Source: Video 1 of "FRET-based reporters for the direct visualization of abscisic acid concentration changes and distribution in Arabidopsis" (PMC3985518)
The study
The authors build ABAleons, genetically encoded FRET sensors for the plant hormone abscisic acid (ABA), characterise them in vitro, and express them in Arabidopsis to follow ABA in living tissues.

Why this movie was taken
To watch the sensor in different tissues when ABA is added from outside. All plants are Col-0 expressing ABAleon2.1. Colour shows the cpVenus173/mTurquoise emission ratio: blue is a low ratio (more ABA), red a high ratio (less ABA); colour outside the tissue is background. Panels: A, guard cells in epidermis from 45-day-old plants; B, hypocotyl; C, root maturation zone; D, root elongation zone (B-D, 5-day-old seedlings). 10 µM ABA is added at 00:00:00. The printed clock (h:min:s) runs from -00:04:00 to 00:59:30; the methods give 6 s between images. Panels A and D are black in the last frame, so they probably end earlier. No scale bar is visible in the frames supplied.

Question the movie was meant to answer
Does the sensor ratio change after ABA is added, and if so, when and where in each tissue?

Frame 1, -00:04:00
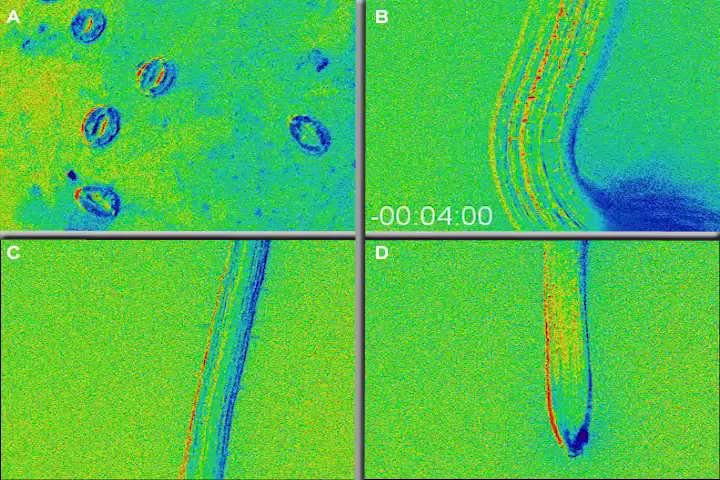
The plants are still untreated, so each tissue is reporting its resting ABA. ABAleon2.1 joins an ABA receptor (PYR1) to part of its phosphatase partner (ABI1) between two fluorescent proteins; hormone binding draws receptor and phosphatase together, and the resulting change in shape lowers FRET and the emission ratio. In the plant's own pathway, the same pairing inhibits the phosphatase and frees SnRK2 kinases, which in guard cells activate anion channels and close the pore, and in roots and hypocotyls adjust growth. Adding 10 µM ABA will test how quickly external hormone reaches the sensor in each tissue.

At four minutes before addition, the guard cell pairs mostly read low, consistent with substantial resting ABA, which would leave the sensor less room to respond. The hypocotyl has files of higher ratio, and the inner elongation zone reads moderately high above a low-ratio root tip, suggesting less bound ABA in those regions. The maturation zone is mixed. Opposite high and low flanks on both root zones and several stomata probably reflect misaligned emission channels, so I would not read them as ABA gradients. Autofluorescence or pH could also shift absolute ratios, making each tissue's change from its own baseline the safer evidence.

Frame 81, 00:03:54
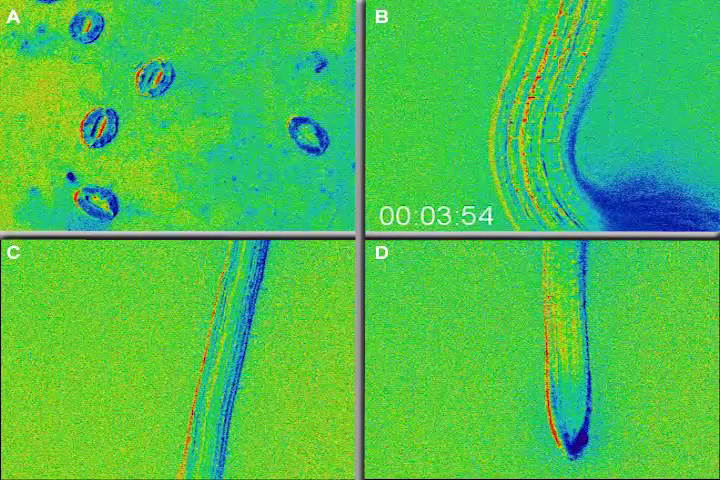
The root tip's young cells are the first to register the added ABA, and among them those just behind the tip lead. Through the four minutes before addition the elongation zone held its moderately high ratio. About a minute after addition the cells just behind the tip begin to fall, and they drop steeply between 2 and 4 minutes; the inner files of the elongation zone start about a minute later and are only modestly lower by 3:54. More ABAleon is therefore probably hormone-bound, meaning ABA has crossed the plasma membrane into the cytosol within minutes. ABA is a weak acid, so its protonated form can diffuse in from the acidic wall, and importers may help. Thin walls and cells filled mostly with cytoplasm would favour an early response near the tip, though a cytosolic pH shift could contribute.

The hypocotyl files keep their pattern, perhaps because the cuticle slows uptake, and the maturation zone has at most just begun to fall. The guard cell pairs dip slightly in the first two minutes and recover by about four; so brief and shared a change is more likely disturbance from adding the solution than hormone binding. Their pores do not narrow.

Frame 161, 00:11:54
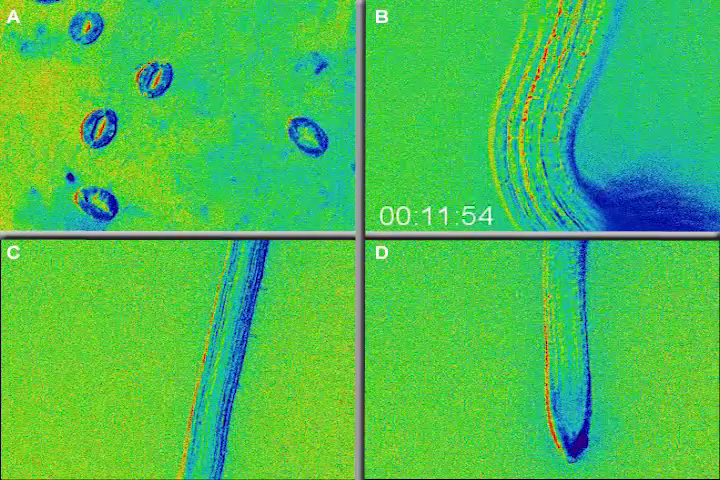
ABA now registers in all four tissues, one after another. The elongation zone makes most of its fall between about 3 and 10 minutes, then changes slowly, leaving a few faint higher-ratio files. The slowing could mean that ABA entry is balancing export and breakdown, or that ABAleon2.1 is nearly saturated. In vitro it binds ABA at roughly 100 nM, far below the 10 µM supplied, so a plateau need not mean that cytosolic ABA has stopped rising.

The maturation zone starts down at about 4 minutes. One flank drops quickly by 10 minutes, while the central files fall more gradually and their higher-ratio streak has largely gone by 11:54. ABA probably reaches these inner cells later because it must cross outer cell layers and, perhaps, an endodermis with Casparian strips.

Guard cells respond too: from about 5 to 6 minutes three of the five pairs fall steadily below their already low start. Resting ABA had therefore not filled their ABAleon, and hormone is reaching their cytosol, although their pores do not narrow.

The hypocotyl begins to fall only at the end past its bend, next to the blurred low-ratio band; the straight part barely changes. ABA is therefore not entering evenly along the organ.

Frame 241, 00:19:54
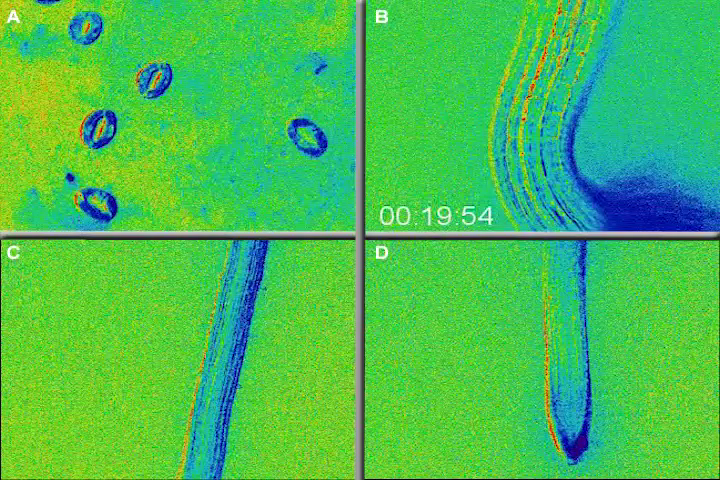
ABA's effect now travels along the hypocotyl instead of appearing everywhere at once. The cells past the bend, which fell first, continue down; those around the bend make their main fall by 19:54, the cells above it are just starting, and the far straight part is almost unchanged. At any one level the outer and inner files fall nearly together. ABA therefore probably arrives lengthwise, either moving from cell to cell or through the vascular tissue and cell walls, or in a bath front creeping along the organ. Slow crossing of the cuticle everywhere would not give this order, and neither would bleaching or a general drift.

The maturation zone continues its gradual fall, with most remaining intermediate files becoming low and its high-ratio flank weakening. That flank's absolute value is unreliable, but its fall from its own baseline fits continuing ABA entry. The elongation zone changes little beyond slight fading of its residual files, consistent with a sensor near saturation or with entry balanced by removal.

The three responding guard cell pairs level off by about 14 to 16 minutes, a fourth declines more slowly, and the fifth does not change. ABA has thus risen in most guard cells, yet the slit-like pores keep their width.

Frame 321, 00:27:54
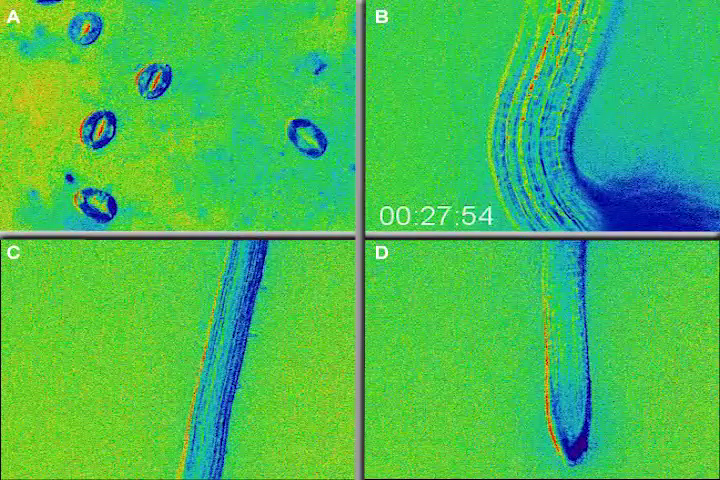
The ABA front in the hypocotyl passes the bend and enters the straight part. The cells just above the bend make their main fall between 19:54 and 27:54, those below only settle further, and the far upper files begin to fall after about 24 minutes and still keep the highest values. The response has taken roughly 8 minutes to advance by one hypocotyl width. The higher-ratio lines that thin in its wake trace long cell edges and cross-walls, where a large vacuole probably presses the sensor-containing cytosol into a thin layer. More ABAleon there is probably binding ABA. Adjacent high and low lines may still include channel misalignment.

Both root zones stay low and neither recovers; the maturation zone still creeps downward and the elongation zone has almost stopped. Continued ABA supply probably outpaces export and breakdown, or keeps the sensor near saturation, so ABA removal could be under way without being visible.

The responding guard cells hold their lower ratio, and most pores still show no narrowing. Elsewhere, 10 µM ABA reduced Arabidopsis apertures by about 15% within 15 minutes and 30% by 30 minutes [PMC3564773], so closure here is slow or weak. ABAleon can itself make plants less sensitive to ABA [PMC10356609], which may contribute.

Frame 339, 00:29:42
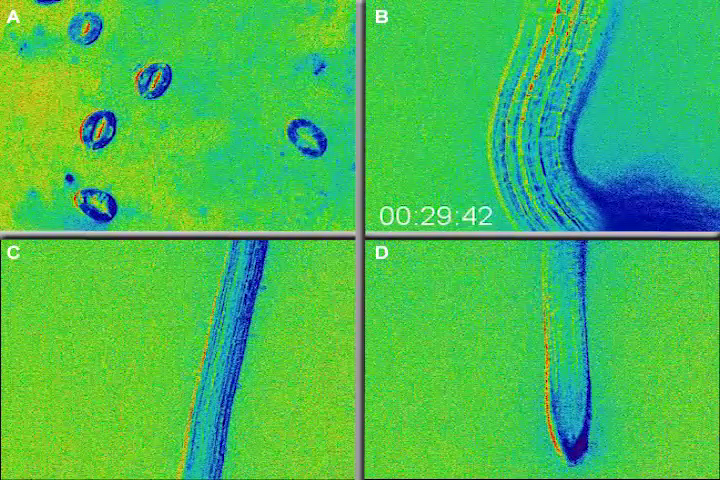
The hypocotyl alone is still visibly responding, and in these 108 seconds the fall is greatest in its far upper files, where the ABA front has now arrived. The change there is small beside the flicker of single frames, but it is several times larger than that around the bend, which is settling. Its higher-ratio lines still stand out, strongest in the upper central files.

The contrast with the root is one of delivery: the elongation zone fell visibly within about three minutes, whereas successive parts of the hypocotyl fell at very different times although all carry the same ABAleon2.1. Sensor binding is therefore unlikely to set the hypocotyl's pace. Arrival of ABA along the organ probably does, perhaps slowed by local breakdown or conjugation of the hormone.

Both root zones hold their low ratios, with only faint residual files in the elongation zone, so ABAleon there remains mostly bound or near a balance of ABA entry and removal. The guard cells that responded also stay low, and their slit-like pores keep their width.

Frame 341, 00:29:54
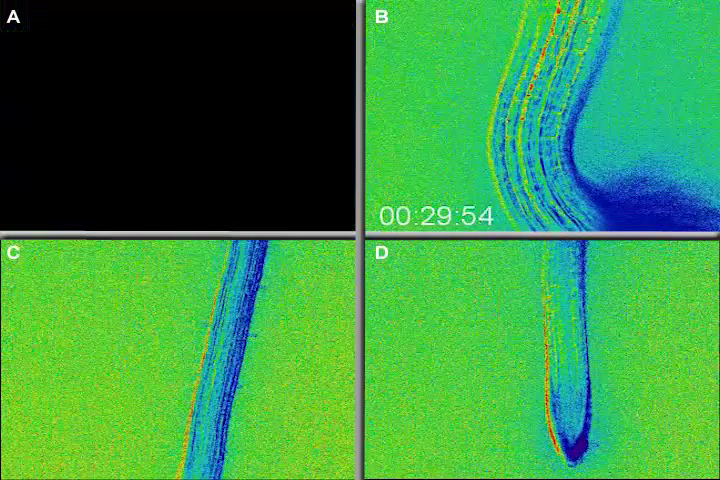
The guard cell recording ends here, and the loss of that panel is not a biological change. Its last visible frame, at 29:42, leaves four of the five pairs lower in ratio than they began, three of them clearly. They started low, consistent with substantial resting ABA, yet their ABAleon still had room to bind more, so added hormone did reach their cytosol. The epidermis around them did not fall, which argues against a drift shared by the whole panel. The pair that stayed unchanged may have begun nearer saturation or received less ABA.

The pores show no consistent narrowing; the widest is too poorly outlined to judge. Sensor binding took about 15 minutes, while closure requires guard cells to lose ions and water and may lag behind it or be weak in these plants.

The other tissues do not visibly change in these 12 seconds. The hypocotyl keeps its higher-ratio lines and both root zones stay low, so nothing yet suggests that ABA removal is overtaking entry in the roots.

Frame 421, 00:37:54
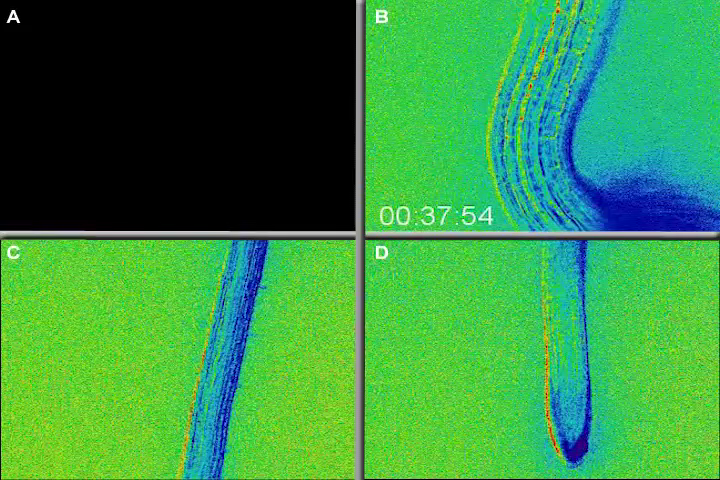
The far upper hypocotyl now makes its main response: its files fall strongly over these eight minutes, while the parts the ABA front passed earlier only drift lower. The upper central files lose many of their most extreme ratios, and the pattern of cell edges and cross-walls persists. The front has therefore reached the whole visible length, more than 20 minutes after the cells past the bend responded. The near-steady advance suggests that hormone moves along the organ, by transport within it or in the bath beside it, and evenly illuminated tissue would not bleach in such a sequence. The surviving lines do not prove that ABA is excluded from these cells, because some may come from channel misalignment or wall autofluorescence.

Both root zones stay low and show no recovery, and the maturation zone still creeps down. In other work, ABA speeds its own removal from root cytosol, which fits induction of the CYP707A enzyme [PMC3985517], but here external hormone probably replaces what is lost, or ABAleon is too near saturation to reveal a modest decrease. The root tip advances by only about a twentieth of the root's width; ABA can restrain elongation, but mounting or imaging stress could do the same, so growth inhibition remains a guess.

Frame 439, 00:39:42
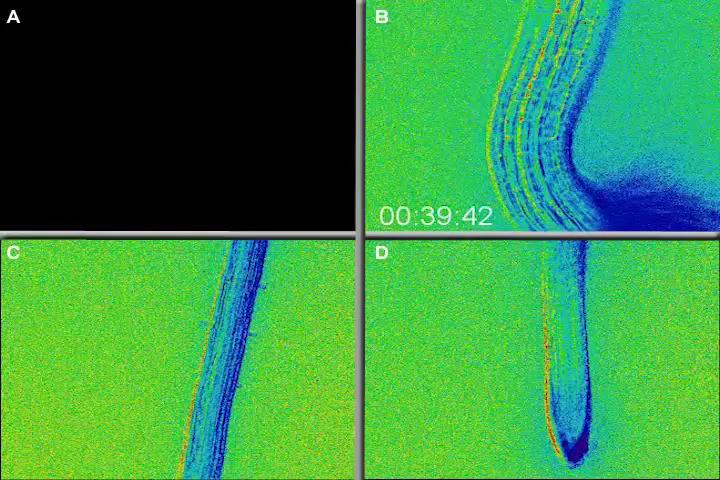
No tissue makes a clear new response in these 108 seconds. The hypocotyl cells keep the same higher-ratio edges and cross-walls, both around the bend and in the upper files, and any further fall is no larger than the flicker between neighbouring frames. Their ABA entry and removal are therefore close to balance, or still so slightly mismatched that the sensor needs many minutes to show it.

Both root zones hold their low ratios, with only faint residual files in the elongation zone. ABAleon binds ABA reversibly, so a ratio that stays low nearly 40 minutes after addition probably means that the cytosol still contains enough free hormone to keep the sensor occupied. It does not show that ABA metabolism is idle: near saturation, even a sizeable fall in ABA could pass unseen. The root tip does not visibly advance, but the interval is too short to tie this to ABA.

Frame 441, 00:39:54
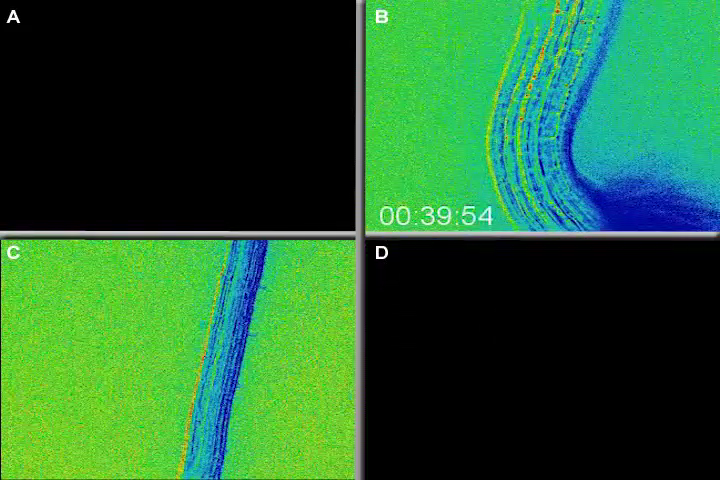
The elongation zone recording ends here, so the loss of that panel says nothing about the root. At 39:42, its last visible frame, the young cells were still in the low-ratio state that they had mostly reached by about 10 minutes, with only faint residual files. They took up ABA fastest of the four tissues, the cells just behind the tip ahead of the rest, and then held ABAleon mostly bound for some 30 minutes, falling slightly further without visible recovery. Breakdown and export therefore never lowered cytosolic ABA enough for the sensor to release it detectably, which is expected while the bath probably keeps resupplying hormone. Whether these cells had begun to increase ABA removal cannot be judged without washing the hormone out.

The hypocotyl and maturation zone do not visibly change in these 12 seconds. The hypocotyl keeps its higher-ratio edges and cross-walls. Its far upper part, the last to respond, may not have finished, and the maturation zone is also still approaching its low plateau slowly.

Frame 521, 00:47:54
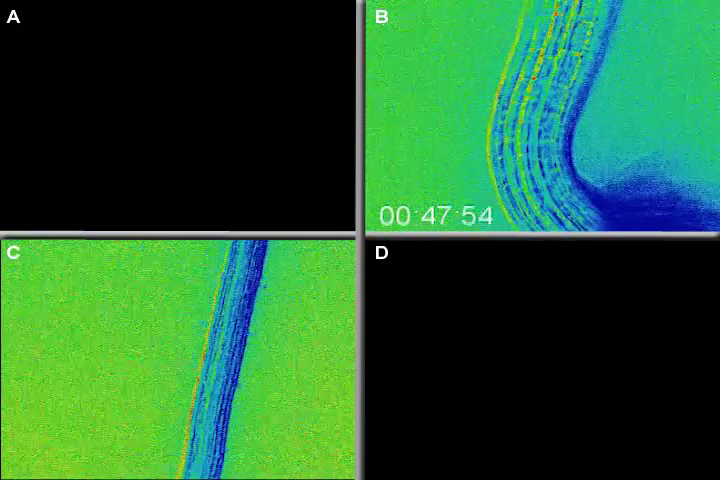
The hypocotyl is nearly at balance, and its remaining fall over these eight minutes is small and greatest in the far upper part, which responded last. A few of the most extreme points along its upper central files weaken, but the image also becomes smoother late in the interval, which alone would mute such points. The longitudinal edges and cross-walls otherwise keep their pattern, so ABA entry is probably almost matched by export, breakdown and conjugation. Glucosyltransferases, known to convert ABA into an inactive ester that can be stored in the vacuole, could contribute to that removal, but the sensor does not show it directly.

The maturation zone sinks very slightly further and does not recover, so ABAleon there probably remains largely occupied while the bath supplies hormone. Neither organ visibly changes shape. That says little about ABA action: maturation-zone cells have normally finished elongating, and hypocotyl growth over eight minutes could be too small to see.

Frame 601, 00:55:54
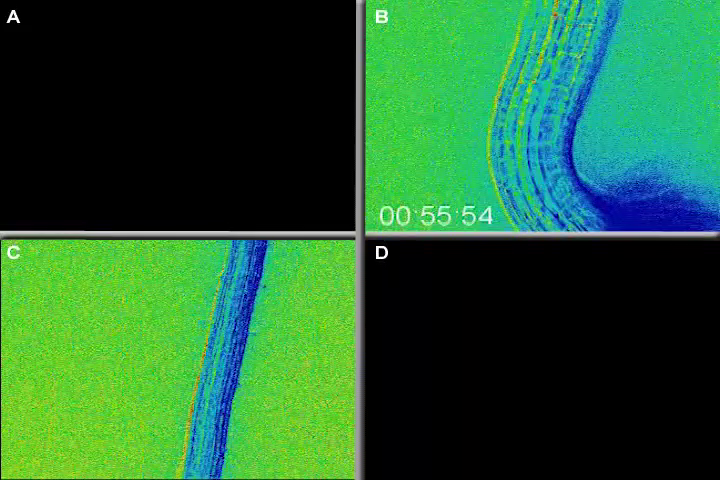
The hypocotyl cells now hold close to a steady state, with no clear further fall in ratio over these eight minutes. Their upper central files and longitudinal edges stay relatively high. The low-ratio strips around the bend look slightly paler by 55:54, but this mild flattening of contrast is not a convincing rise across the tissue. Dimming sensor signal or a small focus shift could produce it, so I would not call it ABA release. ABA entry is probably almost matched by export, breakdown and conjugation.

The maturation zone also stays low, with its faint intermediate files unchanged beyond flicker. Nearly 56 minutes after addition, ABAleon there has not visibly returned toward its starting ratio, probably because the bath still supplies hormone. Its binding range matters too: with an affinity near 100 nM, the sensor could stay mostly occupied even if cytosolic ABA had fallen well below 10 µM. A stable ratio therefore shows sustained occupancy, not a constant hormone concentration.

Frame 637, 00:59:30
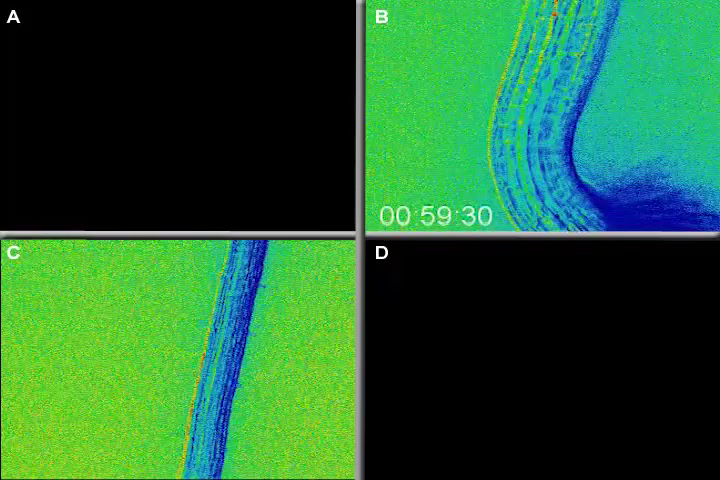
Neither remaining tissue makes a clear new response, so the recording ends with ABAleon still largely bound. The hypocotyl keeps its higher-ratio edges and cross-walls, and the slight paling noted at 55:54 does not develop into a rise, which argues against ABA release. Its plateau could mean balanced ABA entry and removal, but also that the responsive sensor is nearly occupied and the remaining lines are partly misalignment or wall signal. The maturation zone stays low, without recovery.

Over the hour, the ratio fell first just behind the root tip, then through the elongation zone within minutes, and then in the maturation zone from about 4 minutes and in most guard cells from about 5 to 6. In the hypocotyl it fell as a front, midway down at about 13 minutes past the bend and at about 35 minutes at the far end. Since all carry the same sensor, this order probably reflects differences in ABA access, resting ABA and removal, and in the hypocotyl the spread of hormone along the organ. Without a mock-treated tissue here, pH could still contribute, but bleaching would not produce a travelling front.

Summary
ABAleon2.1 joins an ABA receptor to part of its phosphatase partner, so hormone binding changes its shape and lowers the emission ratio. At -00:04:00 the guard cells mostly read low, while the inner elongation zone and the hypocotyl files read higher. After ABA addition at 00:00:00, the cells just behind the root tip fell first, from about 1 minute, followed by the elongation zone, mostly by about 10 minutes; both then stayed low until the last frame at 39:42. The maturation zone started at about 4 minutes, fell mainly by 20 minutes and crept lower to the end. Guard cells fell from about 5 to 6 minutes: three of five pairs clearly, levelling off by 14 to 16 minutes, a fourth more slowly, and one not at all. Most pores did not narrow. In the hypocotyl the response travelled as a front. The fall was half complete at about 13 minutes past the bend, 18 to 21 minutes around it and 35 minutes at the far end, an advance of roughly one hypocotyl width every 8 minutes. Thin walls and cytoplasm-rich cells probably speed ABA entry in the young root, whereas arrival of hormone along the organ probably sets the hypocotyl's pace.

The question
Yes, the ratio falls after ABA addition in all four tissues, at different times. Compare -00:04:00 with 3:54 and 11:54 for the elongation zone, with 11:54 and 19:54 for the maturation zone, and with 11:54 and 29:42 for the guard cells. For the hypocotyl, compare 11:54, 19:54, 27:54 and 37:54, which show the fall moving from the bend to the far end. The order is well supported, but the size is not, because no ratio values are shown. Surrounding background drifts much less than the tissues, and a travelling front is not expected from bleaching. Without mock treatment, pH remains possible, and opposite-ratio flanks are unreliable.

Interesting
1. The hypocotyl response is a front that moves along the organ, with outer and inner files falling nearly together at each level. It starts beside the blurred low-ratio band past the bend, perhaps the root-hypocotyl junction, where ABAleons in other work read high ABA [PMC10356609]. ABA could move through the tissue, or a bath front could creep along it. Confidence is high in the front and low in the route. Applying ABA only to the root, with a dye in the bath, would test it.

2. Guard cells began low yet still responded, so resting ABA had not saturated their sensor, but pores showed no consistent narrowing by 29:42. Closure may lag behind binding, or ABAleon may blunt it, since it can make plants less sensitive to ABA [PMC10356609]. Confidence is high in the ratio fall and low in the cause. Longer recordings beside unlabelled and non-binding-sensor stomata would test it.

3. The root tip advances by only about a fifth to a quarter of the root's width between -00:04:00 and 29:54, although healthy seedling roots often grow about a root width in that time. ABA, mounting or light stress could restrain growth, and drift could explain part of the shift. Confidence is moderate that growth is slow and low that ABA causes it. Mock-treated roots with tracked cell landmarks would test it.

